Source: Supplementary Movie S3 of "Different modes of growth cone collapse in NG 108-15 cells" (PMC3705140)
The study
The authors film growth cones, the motile tips of outgrowing neurites, in cultured NG108-15 neuroblastoma hybrid cells, and compare how F-actin structures and microtubules behave in different growth cone states. No drug or guidance gradient is described for these recordings.

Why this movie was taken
It serves as a reference recording of a spread-out growth cone on a laminin-coated surface, for judging filopodia in other recordings. The cell is transiently co-transfected with mCherry-LifeAct (red, F-actin) and EMTB-3XGFP (green, microtubules); overlap looks yellow. Filopodia are finger-like protrusions containing actin bundles; the lamellipodium is the flat actin meshwork between them. Single panel, live laser scanning confocal imaging, 63x oil objective. The printed clock runs from 00:00:00 to 00:08:10 (read as h:min:s), about 10 s per frame. Scale bar 5 µm.

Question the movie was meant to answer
How do the growth cone's shape and position, its filopodia and its microtubules behave over these minutes, and does the number or distribution of filopodia change?

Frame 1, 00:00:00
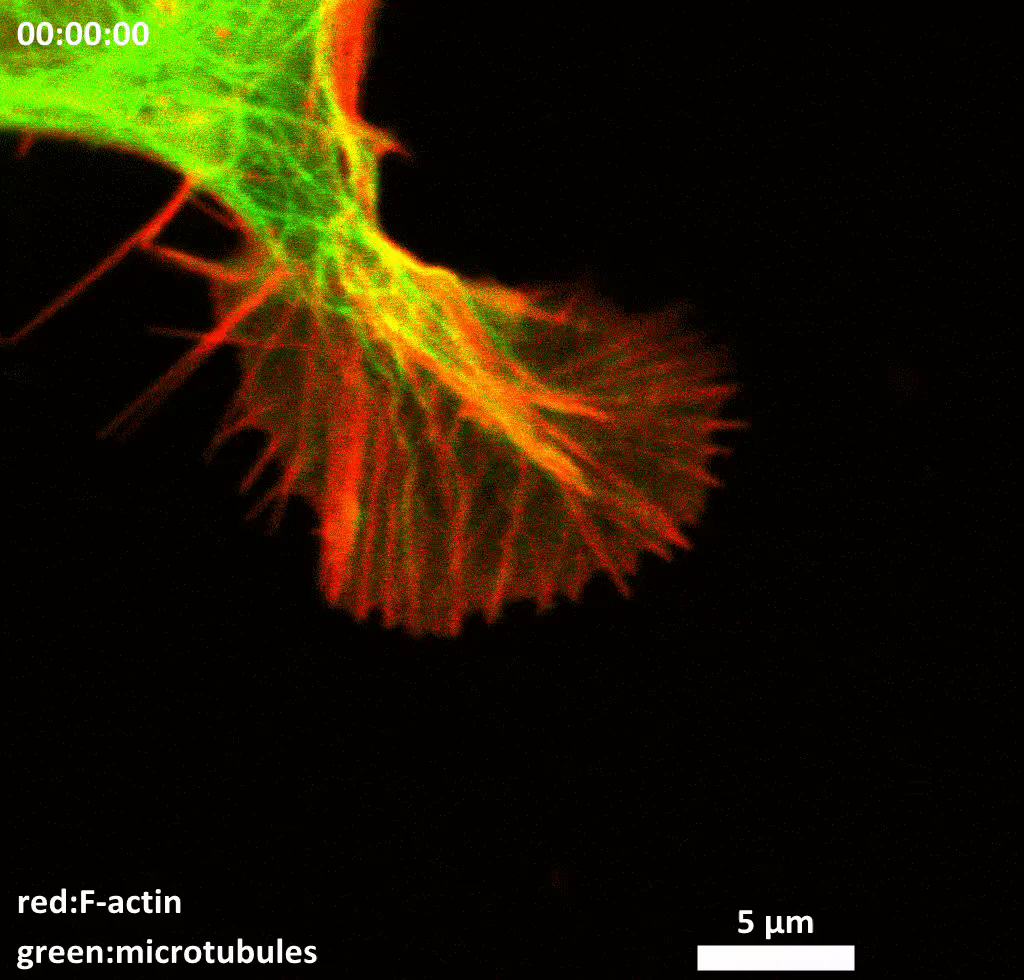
The growth cone is a motor and a sensor at the end of this neurite, and here it is spread into a fan roughly 15 µm across on laminin. In growth cones generally, actin polymerises at the leading edge while myosin and membrane tension drive the network rearward; integrin adhesions to laminin resist that flow, so polymerisation can push the edge out. Microtubules fill the central domain, and single ones probe the periphery, often along actin bundles.

LifeAct shows that division of labour here. Radial actin bundles rib the lamellipodium, most ending as short tips barely beyond its margin, so the filopodia are largely embedded in the veil. Longer, freer filopodia, some several micrometres, project from the neck and the flank beside it. EMTB-labelled microtubules are dense in the neurite, converge at the neck and thin out within the fan. A few faint strands run outward between or along actin ribs, and a thick axial bundle carries both markers, suggesting microtubules aligned with actin, though overlap at this resolution does not prove contact.

One frame cannot show whether the edge is advancing or holding still. The coming eight minutes test whether the fan, its filopodia and its microtubules keep this arrangement without any added cue.

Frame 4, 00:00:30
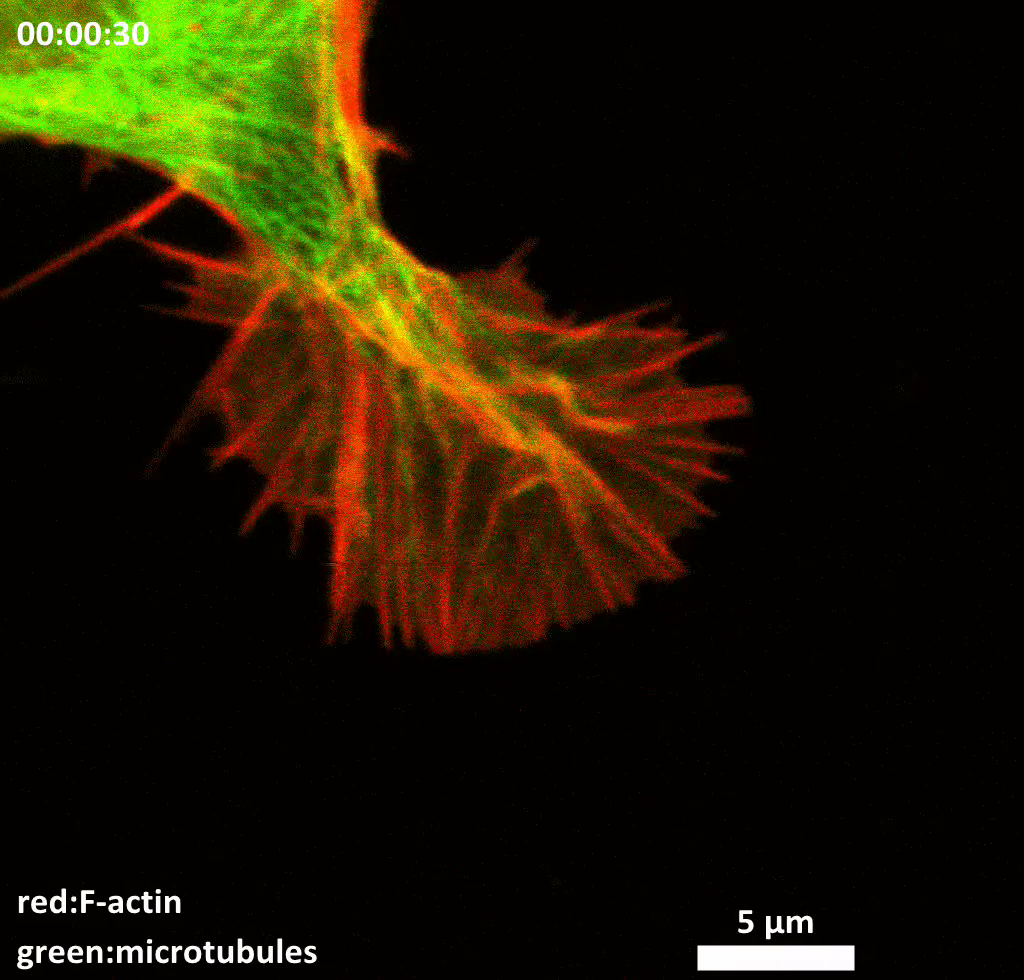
The growth cone is pushing its edge outward while drawing its interior actin inward, so the fan keeps its overall shape and place as its parts are remodelled. The distal veil gains about 1 µm in 30 s, partly filling the gaps between its short tips, while actin features inside the fan move rearward at roughly 2 µm/min. On the neck flank, one long filopodium swings sideways and loses free length as the veil spreads along it, and the veil on the opposite flank grows with a new spike. Filopodia on the far side now stand out sharply, though that margin was blurred earlier, so some may only have come into focus.

Inside, one actin rib hooks where it meets the axial bundle, and a branch carrying both markers kinks. Bundles probably buckle as rearward flow drives them against the central domain, bending any attached microtubules too. EMTB thins out within the fan, but one strand running between the actin ribs straightens and holds its tip about 2 µm behind the distal margin. That microtubule probably slips past the flow or grows fast enough to offset it. It follows rather than leads the edge, so this growth is probably actin-driven.

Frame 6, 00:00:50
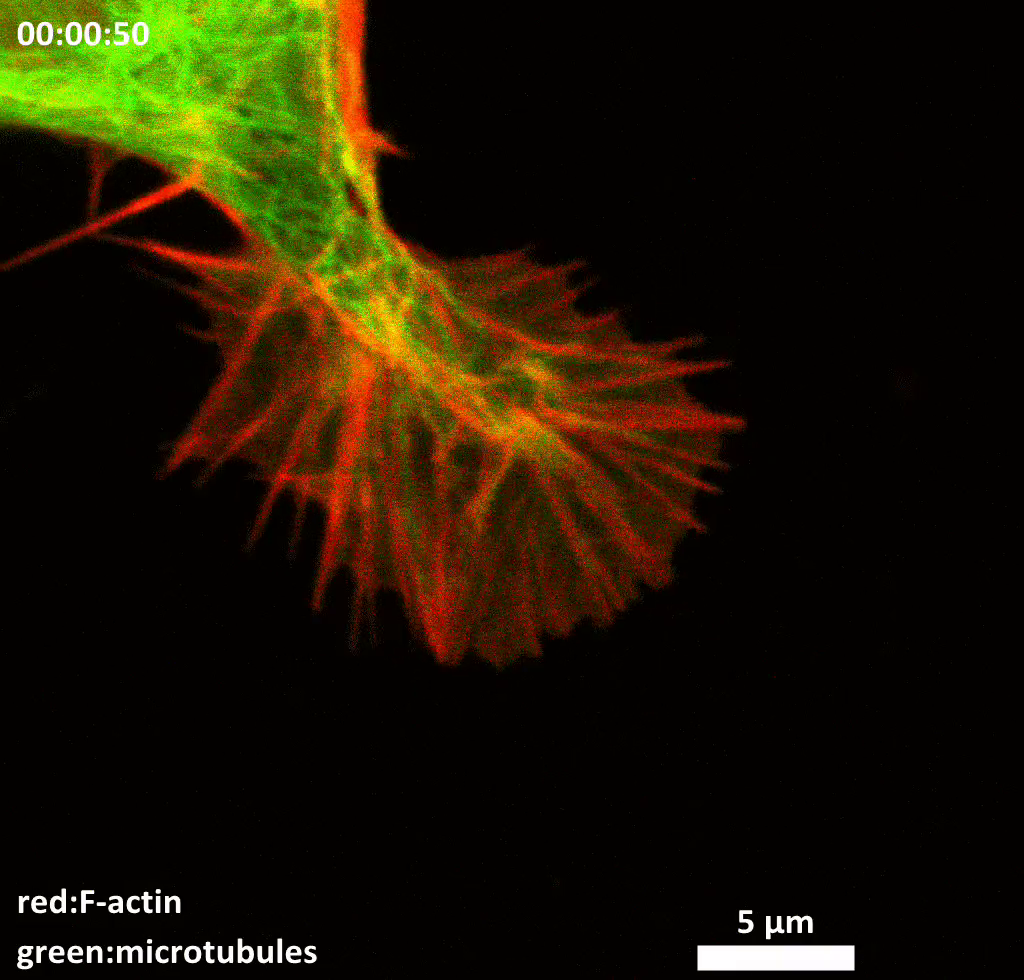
The growth cone is redistributing its protrusion, gaining ground at some margins and losing it at others while its centre stays anchored to the neck. On the far flank, lamellipodium fills in between short spikes until they barely protrude. The distal lobe gains a few tenths of a micrometre, but the veil beside it draws back, leaving thin filopodia more exposed. Free filopodial length therefore depends on the veil as well as on bundle growth. On the neurite, a short spike lengthens until it meets or overlaps a long filopodium.

The axial junction shifts about 1 µm toward the neck, and the kinked branch carrying both markers compacts in the same direction, supporting rearward actin flow. The hooked rib straightens within 10 s, so its bend was transient; tension or pivoting at the junction could explain this. EMTB-labelled microtubules rearrange into an open mesh at the neck, partly perhaps through a focus change, but show no clear advance to the edge.

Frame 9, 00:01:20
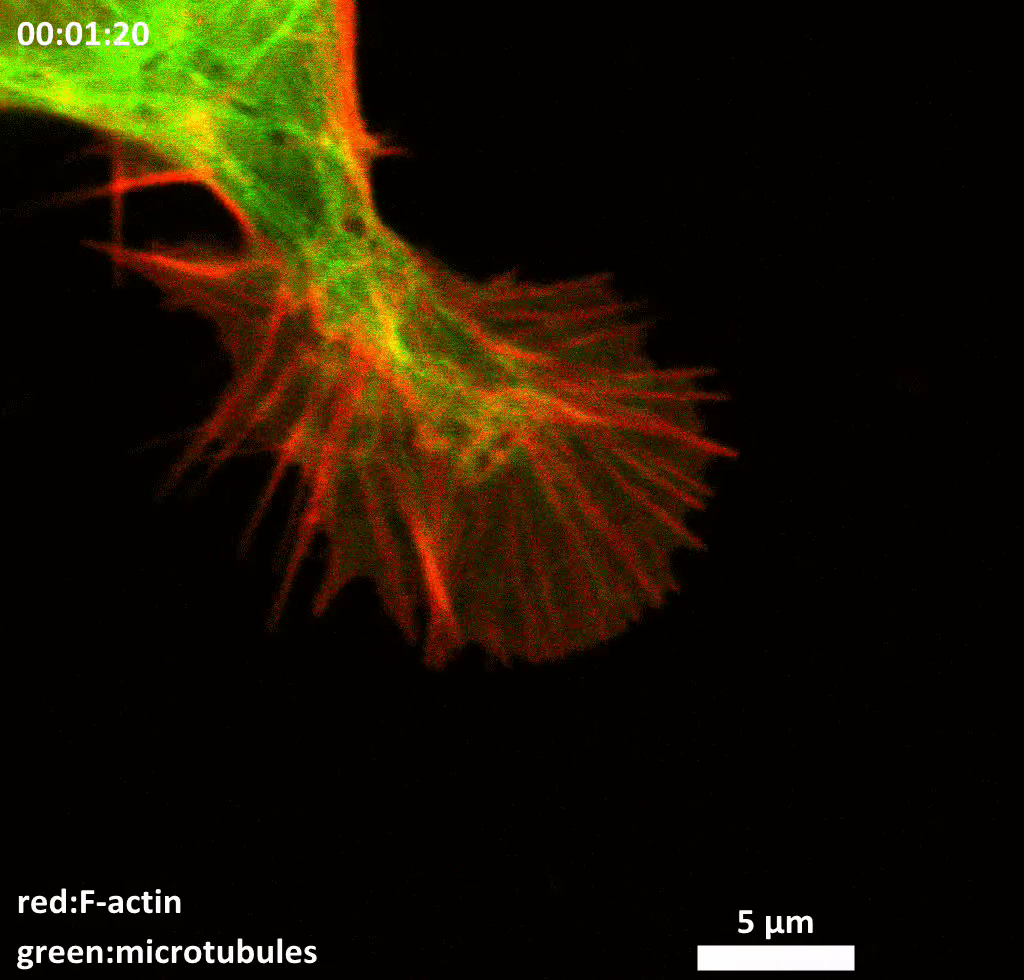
The growth cone's interior is now collapsing its axial scaffold while the edge keeps its ground. The branch carrying both markers curls into a hook within 20 s, then merges into a looped mesh near the junction, and the straight axial bundle becomes shorter and more diffuse. Rearward actin flow probably folds these bundles faster than they can be cleared. Microtubules caught in it would bend too, but EMTB overlap cannot prove that. EMTB condenses into a streak at the neck and still shows no clear advance to the edge.

At the margin, the distal veil smooths as it fills between tips, while beside it the veil draws back into a notch, and one actin bundle stands out more strongly at the boundary. On the neck flank, veil absorbs several short spikes as their neighbouring filopodium lengthens by roughly a micrometre. The neurite spike now crosses two filopodia, so it did not stop at first contact. Protruding filopodia are thus being redistributed, without an obvious overall gain or loss.

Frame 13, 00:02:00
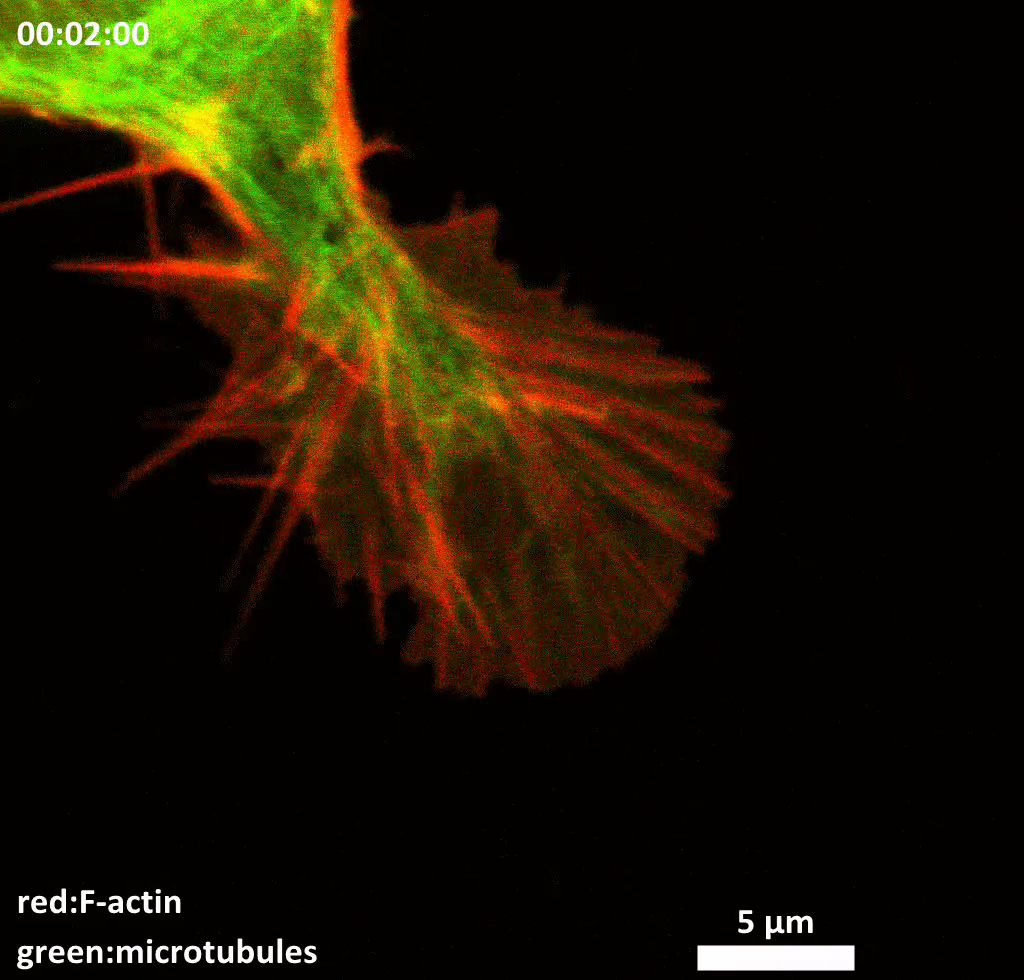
The growth cone is now opening a new protrusive front beside its neck. On the far side, a scrap of lamellipodium appears by 1:40 and spreads into a spiky-edged sheet about 2 µm wide by 2:00. It contains no distinct EMTB strand, so Arp2/3-type branched actin assembly probably drives it without microtubules leading the way. The distal margin advances about 1 µm, and veil embeds more of the far-flank tips.

The opposite flank shows the reverse balance: filopodia lengthen or are bared by roughly a micrometre, a sideways spike emerges, and the long neck filopodium extends and straightens. Free filopodia thus become concentrated on this side, without a clear rise in total number.

Inside, the looped mesh shifts toward the neck and disperses, supporting rearward flow followed by disassembly, though focus may contribute. The bright EMTB streak spreads into finer strands, while a sharp oblique actin bundle forms along the edge of the central domain, perhaps a contractile arc confining microtubules.

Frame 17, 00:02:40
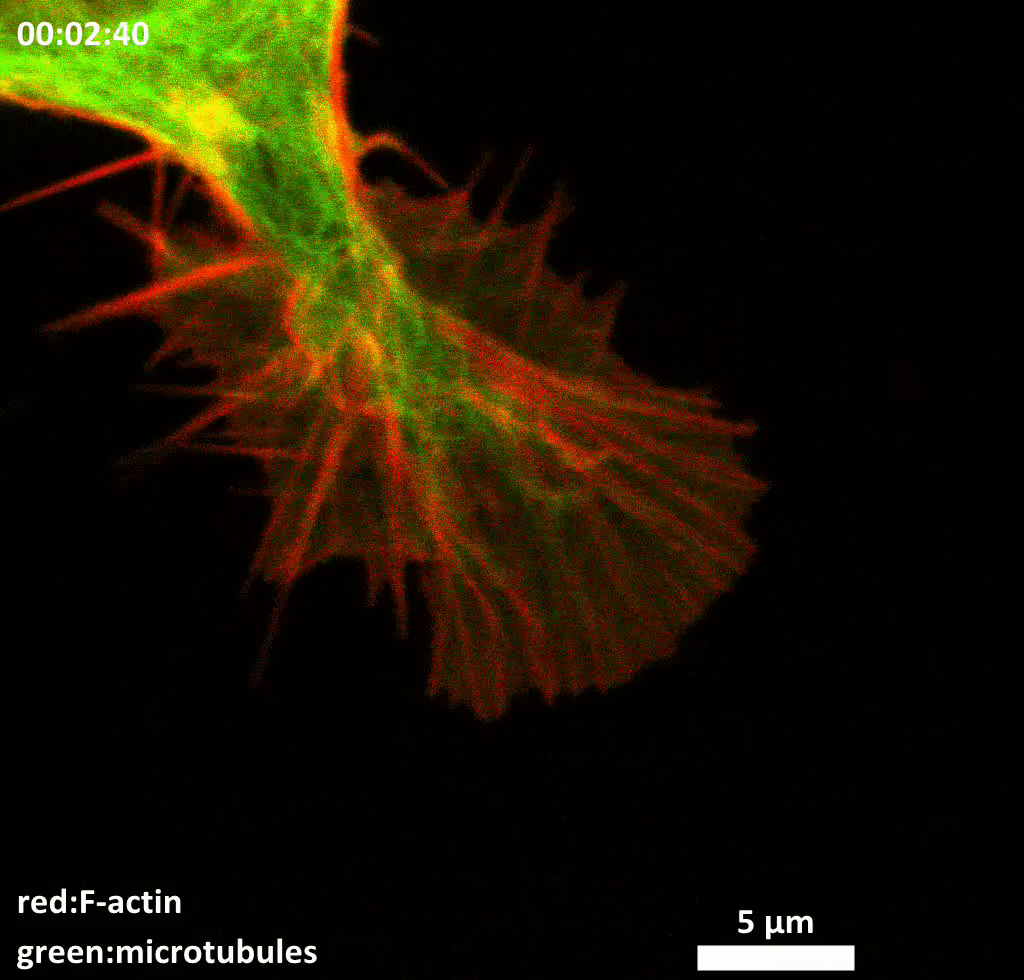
The growth cone is now spreading on both flanks as well as at its tip, so protrusion is evening out around the margin. The far-side sheet gains about 1–2 µm toward the neurite and sprouts spikes from 2:10, some continuous with fine ribs in the veil. Here lamellipodium came first, and the filopodia probably formed by bundling of its filaments. On the opposite flank, veil climbs along the filopodia, burying their shafts and undoing the earlier concentration of free length there. The long neck filopodium pivots about its base, while a hooked neurite spike grows roughly 1.5 µm. The distal edge advances about 1 µm, although the notch beside it deepens.

The oblique actin bundle breaks up by 2:30 and is replaced by loops carrying both markers at 2:40, so it was too short-lived to be a lasting barrier. Compaction by myosin and rearward flow could explain this. A curved EMTB strand now stands out beyond the central domain, and its thin outer part reaches to about 2 µm behind the distal margin at 2:20–2:30. Microtubules therefore come near the protruding edge here without reaching or leading it.

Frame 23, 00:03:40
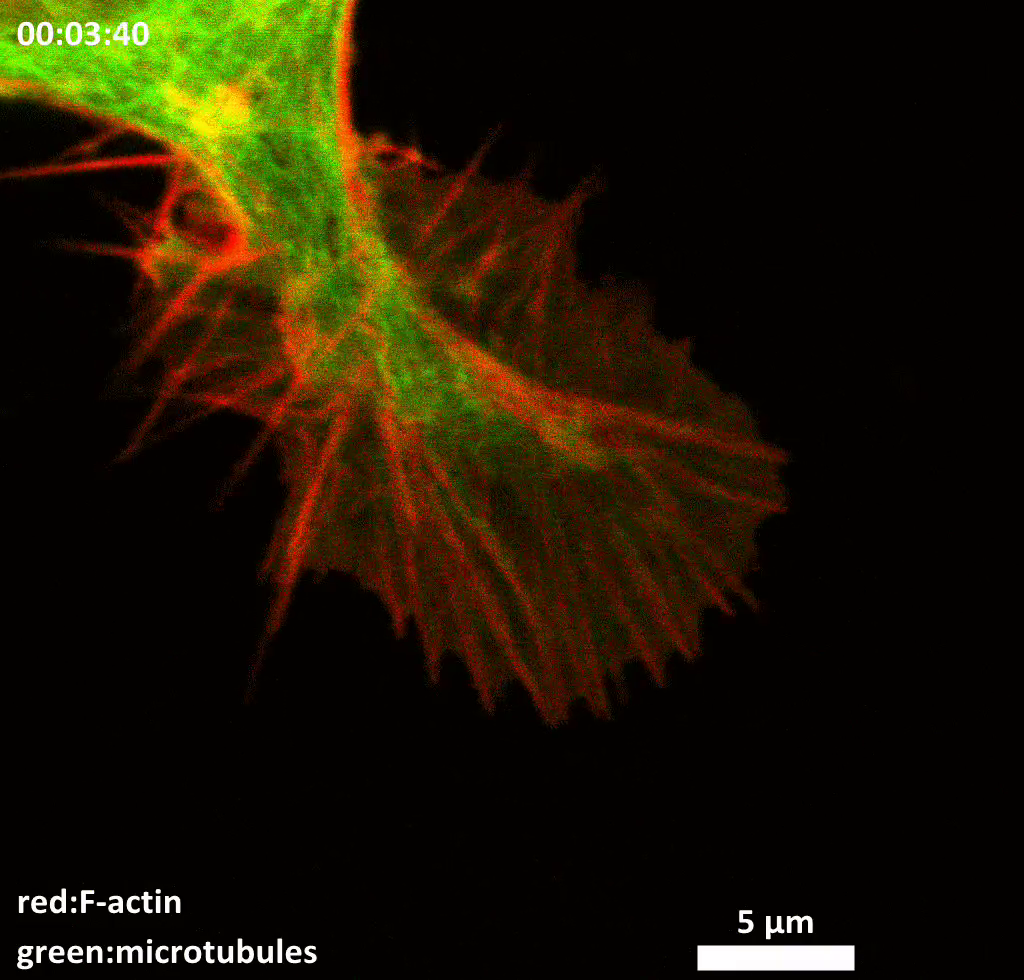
The growth cone is knitting its separate protrusive fronts into one broader fan. Lamellipodium spreads up to about 2 µm between the far-side sheet and the distal lobe, leaving a nearly continuous margin. On the other side, the notch fills and embeds the spikes that stood in it. The lobe's tip advances only about 0.5 µm, and by 3:10 its smooth edge has become toothed as ribs emerge, with free tips at the front rising from about 3 to 8–10. The veil between them probably stalls while bundle tips persist, so many of these filopodia are existing ribs exposed and not newly built ones.

On the neck flank, the long filopodium swings distally and loses free length. Nearer the neurite, crossing filopodia and a scrap of veil close off a small gap by about 3:10, and LifeAct signal then builds up within it. On the far side, the hooked neurite spike crumples as the sheet reaches it. Several ribs toward the far flank gather into a thicker bundle, perhaps by lateral zippering.

The curved EMTB strand is no longer distinct by 3:00, so that excursion was brief or left focus. Microtubules remain concentrated centrally, and the loops beside them open into straighter strands.

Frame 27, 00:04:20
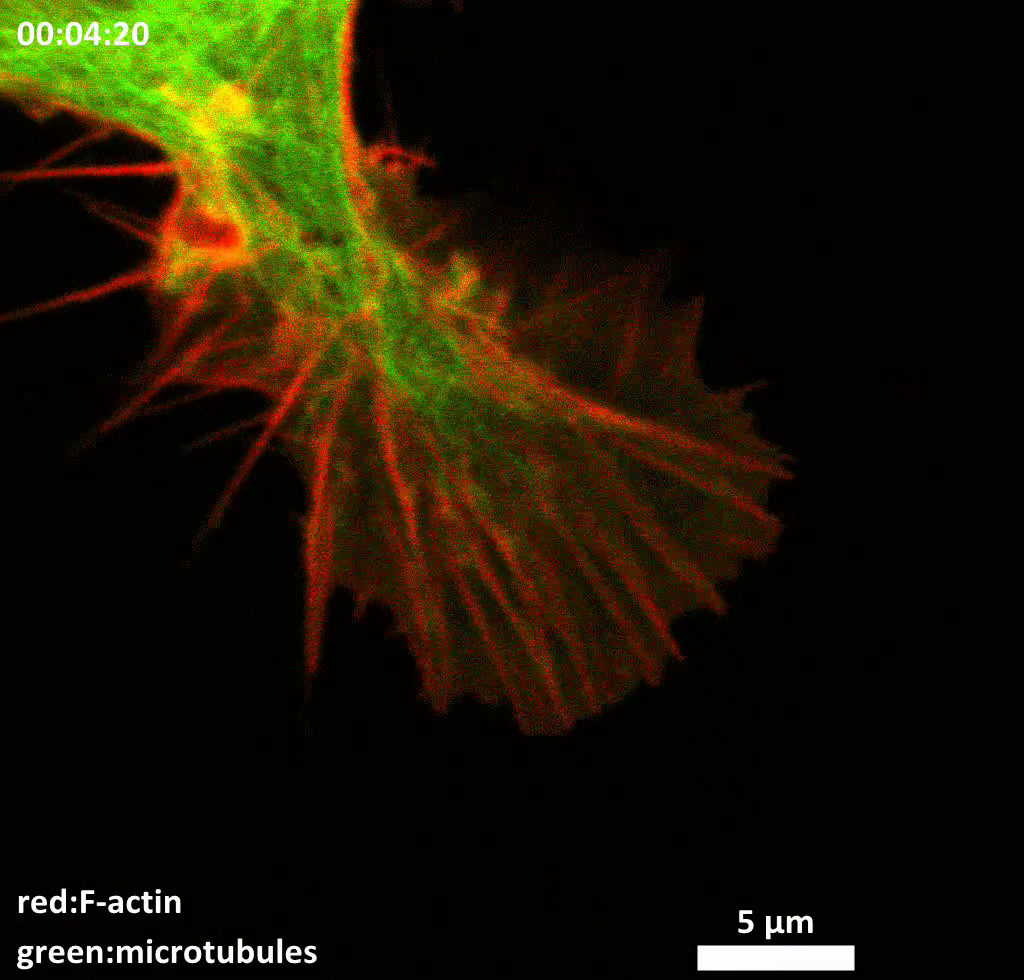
The growth cone is again trading margin between its sides: its protrusion shifts distally while the sheet beside the neck withdraws. The far-side sheet fades nearest the neurite and its spikes shorten or disappear, yet farther along the same flank the edge gains about 1–2 µm and grows new points. The blurred margin suggests some of the sheet is lifting from focus. At its base, a small spot carrying both markers enlarges by 4:00 and curls by 4:20, probably actin and microtubules folded together by rearward flow.

On the neck flank, the veil draws back by about 1 µm as a long filopodium swings distally, baring its shaft. Two neighbours gain free length, one reaching roughly 5 µm, so free filopodia concentrate here again without a clear rise in number. At the tip, veil fills between teeth while the front advances only about 0.3 µm, supporting a temporary stall.

The nearby axial bundle thins and splays. EMTB shows faint strands among the proximal ribs, but none clearly reaches the edge.

